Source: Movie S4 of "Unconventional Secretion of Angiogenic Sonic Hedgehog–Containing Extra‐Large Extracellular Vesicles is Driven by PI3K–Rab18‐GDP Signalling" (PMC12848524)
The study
The authors use cultured human mesenchymal stem cells and mouse NIH3T3 fibroblasts to study how cells make and release extra-large extracellular vesicles (over 600 nm across) carrying the signalling protein sonic hedgehog (SHH). They test the roles of PI3K signalling, the small GTPase Rab18 and the chaperone Hsp90α, using drugs and Rab18 mutants.

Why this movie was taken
To follow SHH-containing structures live at the cell surface during treatment with the Rab inhibitor CID1067700 (40 µM). The NIH3T3 cell carries SHHN-EGFP (green, the N-terminal part of SHH) and Hsp90α-tagRFP (red); overlap appears yellow to orange. Single panel with both channels merged, lattice light-sheet microscopy. The printed clock (apparently h:min:s) runs from 00:20:50 to 00:55:50 in the usable frames, about 50 s per frame if evenly spaced; the legend says the movie spans 1 h. The paper does not state for this movie whether the clock counts from CID addition. Scale bar 10 µm.

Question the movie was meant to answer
During CID treatment, where are the SHHN-EGFP structures in and around the cell, and how do their position, shape and number change over time?

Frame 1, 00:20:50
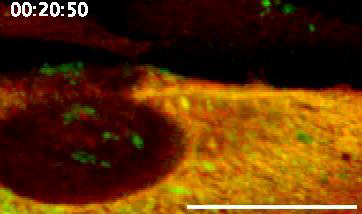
This is an NIH3T3 fibroblast making SHHN-EGFP, the signalling domain of sonic hedgehog, alongside tagged Hsp90α, a mainly cytosolic chaperone. SHH normally enters the ER, moves through the secretory pathway and leaves the cell in several forms, including on vesicles. Rab GTPases direct such traffic by recruiting effectors when GTP-bound. CID1067700 competes for their nucleotide-binding site; first described against Rab7, it also blocks GTP binding to Ras, RhoA, Rac1 and Cdc42 (PMC4527730), so effects here cannot be assigned to Rab18, or even to Rabs alone. The test is whether SHHN-bearing structures still form, move and leave under the drug.

At this point the cytoplasm is loaded with both proteins, their signals overlapping in a fine texture that probably combines SHHN in dense ER with Hsp90α in the cytosol between. Overlap at this resolution does not prove binding. The large oval, poor in both markers, is most likely the nucleus; SHHN clusters within its outline could lie on membrane above or below it. SHHN also gathers along the cell margin beside the nucleus and in small bright bodies near the nuclear rim. An ovoid compartment nearly 1 µm long, farther out in the cytoplasm, excludes Hsp90α to about half the surrounding level while its SHHN merely equals the cytoplasm, so it is an organelle displacing cytosol rather than a concentrated SHHN carrier. Short, faint Hsp90α-containing projections rise from the free edge. A dimmer neighbour carries SHHN puncta, either its own or captured; one frame cannot tell.

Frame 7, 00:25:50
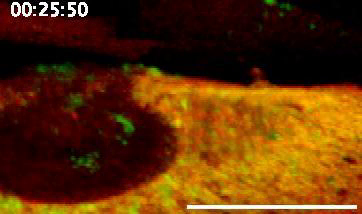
The SHHN-bearing membranes are still moving and reshaping under CID, so the drug has not frozen traffic. Over the nucleus, a compact SHHN body first rounds up, then draws out by about 00:24:10 into a curved band about 1.8 µm long as it shifts roughly 1 µm. It may be tubulating or joining a neighbouring cluster; at 50 s sampling, close apposition looks the same as fusion. Such remodelling favours membranes above or below the nucleus over SHHN inside it. The lower cluster stays nearly in place.

In the cytoplasm, the SHHN-rich bodies are the small ones near the nuclear rim, seen singly at 00:23:20 and 00:24:10 and as a pair by 00:25:00. The Hsp90α-poor ovoid compartment, which has no SHHN above the cytoplasm, drifts outward about 1 µm until 00:24:10. Similar but fainter compartments then lie about 1.5 µm nearer the nucleus at 00:25:00 and 3 µm nearer at 00:25:50. If they are one organelle, motor-driven inward transport is likely, but different organelles entering the plane would look the same.

SHHN puncta now extend farther along the margin, while the Hsp90α-containing projection persists with a knobbed tip and little visible SHHN. I see no SHHN body detach.

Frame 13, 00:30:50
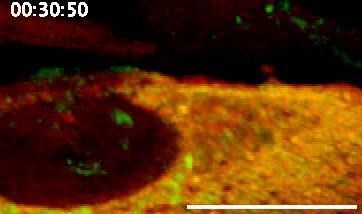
The cell still moves SHHN cargo under CID. A compact SHHN-rich body beside the nucleus brightens by 00:27:30, then one apparently continuous body shifts about 2.6 µm along the nuclear rim in 50 s and another 1 µm by 00:29:10. It is still there at 00:30:50; the 00:30:00 image nearly repeats the one before and adds no independent evidence. That move-then-pause pattern suggests intermittent microtubule transport, though this spacing could also join two different bodies. It travels alongside the nucleus rather than outward, so it is not evidence of secretion. By 00:30:50 further SHHN spots line the rim beyond it. The body holds about twice the SHHN of the cytoplasm around it without any loss of Hsp90α, unlike the ovoid organelles that exclude Hsp90α and have no extra SHHN.

Over the nucleus, the curved band draws back into a compact patch, leaving a small SHHN spot about 1.6 µm away; whether they were ever one membrane is unresolved. The lower cluster thins into an arc.

SHHN patches remain at the cell margin without visible detachment, and the knobbed projection still shows little SHHN. The neighbour's SHHN puncta abruptly form a chain, more likely a cell edge entering the plane than new release.

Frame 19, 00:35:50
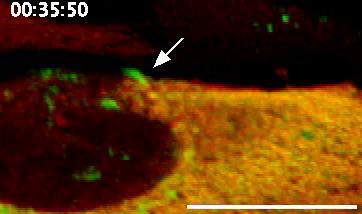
The cell now concentrates SHHN at its surface but does not visibly release it. Beside the nucleus, a faint, flat marginal patch thickens from about 00:32:30, then lengthens obliquely along the edge to roughly 1.5 µm by 00:35:50. Its outer part remains Hsp90α-poor, while its inner end overlaps the Hsp90α-rich cytoplasm. It may be a large SHHN-bearing membrane held at the plasma membrane, a vesicle on its way out, or a captured one. A block of release by CID is not the obvious reading: in the study's own 24 h recordings, free-moving SHH bodies are more numerous with CID than with solvent alone.

Over the nucleus, the compact SHHN body shifts about 1 µm toward the nuclear border, and SHHN spots nearer the margin form a column from about 00:33:20. SHHN at the nuclear rim, a row of spots at 00:31:40, shrinks to one spot and fades by 00:35:00, without visibly travelling outward.

Farther out, Hsp90α-poor compartments appear at sites about 1.5 µm apart with no SHHN above the cytoplasm, weakening my earlier single-compartment transport reading. The Hsp90α-filled knob stands about 1 µm off the free edge, and by 00:33:20 its stalk has thinned to near background, so it may be pinching off; it carries little SHHN. The neighbour's chain disappears by 00:32:30, supporting an edge crossing the plane.

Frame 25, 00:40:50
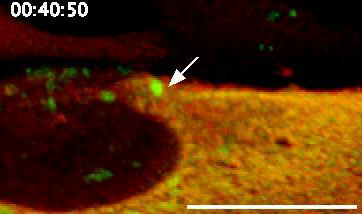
The cell draws the SHHN-bearing marginal body from its outer rim to just beneath the edge. By 00:37:30 the flat, oblique patch has shortened into a compact, brighter body. It then turns more upright, ending by 00:40:00 about 1.6 µm from its 00:35:50 position as an ovoid about 1.3 µm long. Much of that path runs along the margin: its centre comes to lie some 0.7 µm inside the edge, but its outer end stays close to it.

This weakens my outgoing-vesicle reading without excluding it. The cell may be internalising surface or captured SHHN, or pulling back a membrane that never separated. Hsp90α is as strong in the body as in the cytoplasm beside it, whereas ordinary organelles of similar size here exclude it. The body may therefore contain Hsp90α, or lie above or below the cytoplasm within the optical section, which would leave it outside the cell. Its brightening could mean compaction or better focus.

SHHN returns faintly to the nuclear rim from 00:36:40, and a small body there has about twice the surrounding SHHN by 00:38:20, remaining about 1 µm from the nucleus until 00:40:00. Faint SHHN puncta reappear at the vacated margin by 00:40:50, and the body over the nucleus rounds up with little movement. The Hsp90α knob floats about 1 µm off the edge with no visible stalk. No SHHN body detaches in the plane.

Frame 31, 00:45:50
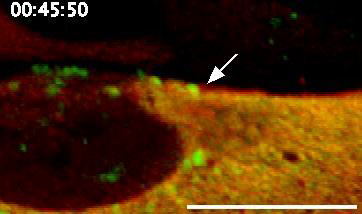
The cell returns the SHHN body to its edge rather than carrying it deeper, so the inward shift I described was temporary and does not establish uptake. By 00:41:40 the body again touches the margin and becomes rounder. It then creeps about 0.6 µm along the edge by 00:45:00. At 00:45:50 two smaller SHHN spots, just over 2 µm apart, flank its last position. The body may have divided into two membranes moving apart, or one spot may be the body after a 1.5 µm jump and the other a newcomer; the 50 s gap hides which. Either way, SHHN moves laterally while remaining at the surface, with no visible detachment.

Beside the nucleus, SHHN collects at the site where a small body sat until 00:40:00. A faint body farther out at 00:40:50 has moved close to that site by 00:41:40, and by 00:42:30 a bright one lies about 1 µm from the nucleus, which fits inward delivery adding to a perinuclear store, although entry into focus remains possible. It drifts slightly along the border, then nearly doubles its SHHN-rich area and excess signal at 00:45:50, with a second lobe on its nuclear side. This suggests growth by arrival of other SHHN membranes, possibly in an endosome or Golgi-derived carrier, but no marker identifies it.

The Hsp90α knob seems to rejoin a short stub of the edge from 00:43:20 to 00:45:00, so its earlier separation may have been a stalk outside the plane.

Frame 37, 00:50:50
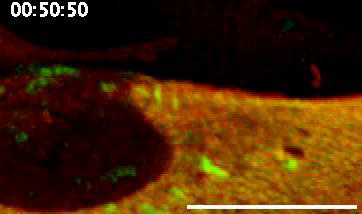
The marginal SHHN body leaves its place, but the frames do not settle whether the cell takes it in or lets it go. At 00:46:40 it is compact and bulges slightly past the edge, its outer part poor in Hsp90α. By 00:47:30 it is gone, and an SHHN-rich rod about 2 µm long lies over the cytoplasm, centred some 3.5 µm away. The authors' arrow treats the two as one. Microtubule motors could carry and stretch it that far in 50 s, but a vesicle released over the cell's upper surface and smeared by its own motion could look the same, as could an unrelated carrier. The rod does not reduce the Hsp90α signal, so its depth is unknown, and it vanishes by 00:48:20. A smaller SHHN streak then lies within 0.5 µm of the body's old site and is still at the edge at 00:49:10, so some of the body may never have left. SHHN gathering beside the dark, vacuole-like compartment from 00:48:20 may be the rod's cargo or another body.

The perinuclear body rounds up by 00:48:20, then draws out obliquely to about 2 µm by 00:50:00 as the gap to the nucleus widens, partly because the nuclear border itself retreats about 0.6 µm. Smaller SHHN streaks lie just inside the margin by 00:50:50. The Hsp90α knob, again without a visible stalk, stretches into a curved filament in the gap between the cells by 00:50:00. I see no SHHN body in that gap; trafficking clearly continues under CID.

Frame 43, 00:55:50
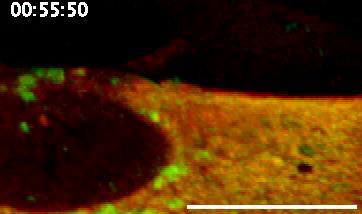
The cell now gathers SHHN membranes next to the nucleus from several directions, which supports net inward traffic and reverses the perinuclear body's outward drift. That body creeps back about 2.3 µm to the nuclear border, changing from a rod to a wedge by 00:53:20 and then to a lobed mass. Its SHHN peaks between about 00:52:30 and 00:54:10, at roughly three times the excess it held at 00:42:30, then spreads along the border and dims by 00:55:50. Accumulation by merging carriers is likely, with some change of focus possible. The SHHN arc over the nucleus shifts toward the same border and is no longer separate after about 00:53:20; it may have joined the mass or left focus.

The smaller body leaves the vacuole-like compartment and travels about 3 µm inward by 00:55:00. The compartment does not follow, so this is selective transport rather than bulk flow. The net rate, about 0.7 µm per minute, is slow for a continuous dynein run, so any motor pull is intermittent or resisted. A streak near the margin rounds up and moves inward, pausing beside the nucleus from 00:52:30.

SHHN patches persist at the edge near the nucleus, and a faint new one appears at the margin at 00:55:50. The free-standing Hsp90α filament fades by 00:53:20, perhaps released, or retracting out of the plane. I see no SHHN release into the gap, but a body leaving over the top of the cell would escape this view.

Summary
Fibroblasts load SHHN into ER-derived secretory membranes, and Rab GTPases help direct where those membranes go. Under CID, this cell kept its SHHN membranes moving and reshaping from 00:20:50 to 00:55:50. SHHN clusters over the nucleus rounded up, stretched and shifted, while patches persisted at the cell edge. Beside the nucleus, a marginal patch thickened from 00:32:30 and compacted into an ovoid about 1.3 µm long by 00:40:00 as it moved just beneath the edge. It touched the edge again by 00:41:40 and crept along it, with two smaller spots at 00:45:50. At 00:47:30 the marginal body was gone and an SHHN rod lay 3.5 µm away over the cytoplasm, then vanished within 50 s; this could be inward retrieval, a vesicle passing over the cell after release, or another carrier. The clearest trend is perinuclear gathering: a small rim body seen on and off from 00:27:30 became bright at 00:42:30, roughly tripled its SHHN excess by 00:52:30 to 00:54:10, and ended as a lobed mass at the nuclear border while smaller carriers also moved inward. Bright SHHN bodies within the cytoplasm did not reduce the Hsp90α signal, so they either contain Hsp90α or overlap cytoplasm in depth; those over the nucleus and in the neighbour had little or no Hsp90α above background. Separate organelles excluded Hsp90α but had no extra SHHN.

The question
Partly. SHHN-EGFP structures lie at the cell margin, over or under the nucleus, and in perinuclear cytoplasm; the neighbour also carries puncta. The arrowed structure stays at the margin until 00:46:40, changing from a flat patch to a round body about 1 µm across and then to smaller spots, before the rod and disappearance. Body counts show no reliable trend because bodies enter and leave focus and 50 s gaps obscure identity, but the perinuclear body grows. No SHHN body is seen in the gap between cells, yet exit over the top of the cell would be invisible here. The study's other movies point that way. In its side view under CID, SHH gathers beside the nucleus and then rises toward the top of the cell. After 24 h, one CID field has about three times as many moving SHH bodies as the solvent field (about 12 against 4 per frame). Cells with GDP-bound Rab18 likewise show more moving bodies than those with GTP-bound Rab18. These single fields fit increased secretion rather than CID-induced surface retention. This movie alone cannot confirm it, and CID also hits Rho and Ras GTPases (PMC4527730).

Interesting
First, the SHHN puncta at the edge near the nucleus become fewer, rounder bodies about 1 µm across by 00:55:50. Membranes may be clustering or fusing there. Confidence is low to moderate; faster volumetric imaging with a plasma-membrane dye and a surface-only SHH label would test this.

Second, two kinds of compartment displace cytosol. A vacuole-like one lacking both markers, nearly 1 µm long, persists from at least 00:40:50; another excludes Hsp90α but keeps SHHN at about the cytoplasmic level, seen early and again beside the first at 00:55:50. The first could be a swollen endosome, relevant because CID also inhibits Rab7, or a lipid droplet; the second could be an organelle wrapped by SHHN-bearing membrane. Their presence is fairly certain, their identity is not; dextran uptake, LAMP1, a mitochondrial dye, a neutral-lipid dye and Rab7 knockdown would distinguish these.

Third, an Hsp90α-containing knob with little SHHN stands about 1 µm off the free edge. Its stalk fades by 00:33:20, a stub seems to meet it again from 00:43:20 to 00:45:00, and by 00:50:00 it is a free-standing curved filament that fades by 00:53:20. It may be a projection tip whose stalk leaves the plane, or an Hsp90α vesicle being shed. Confidence is moderate for the gap and low for release; a membrane label, full z-stacks and a free-tagRFP control would help.

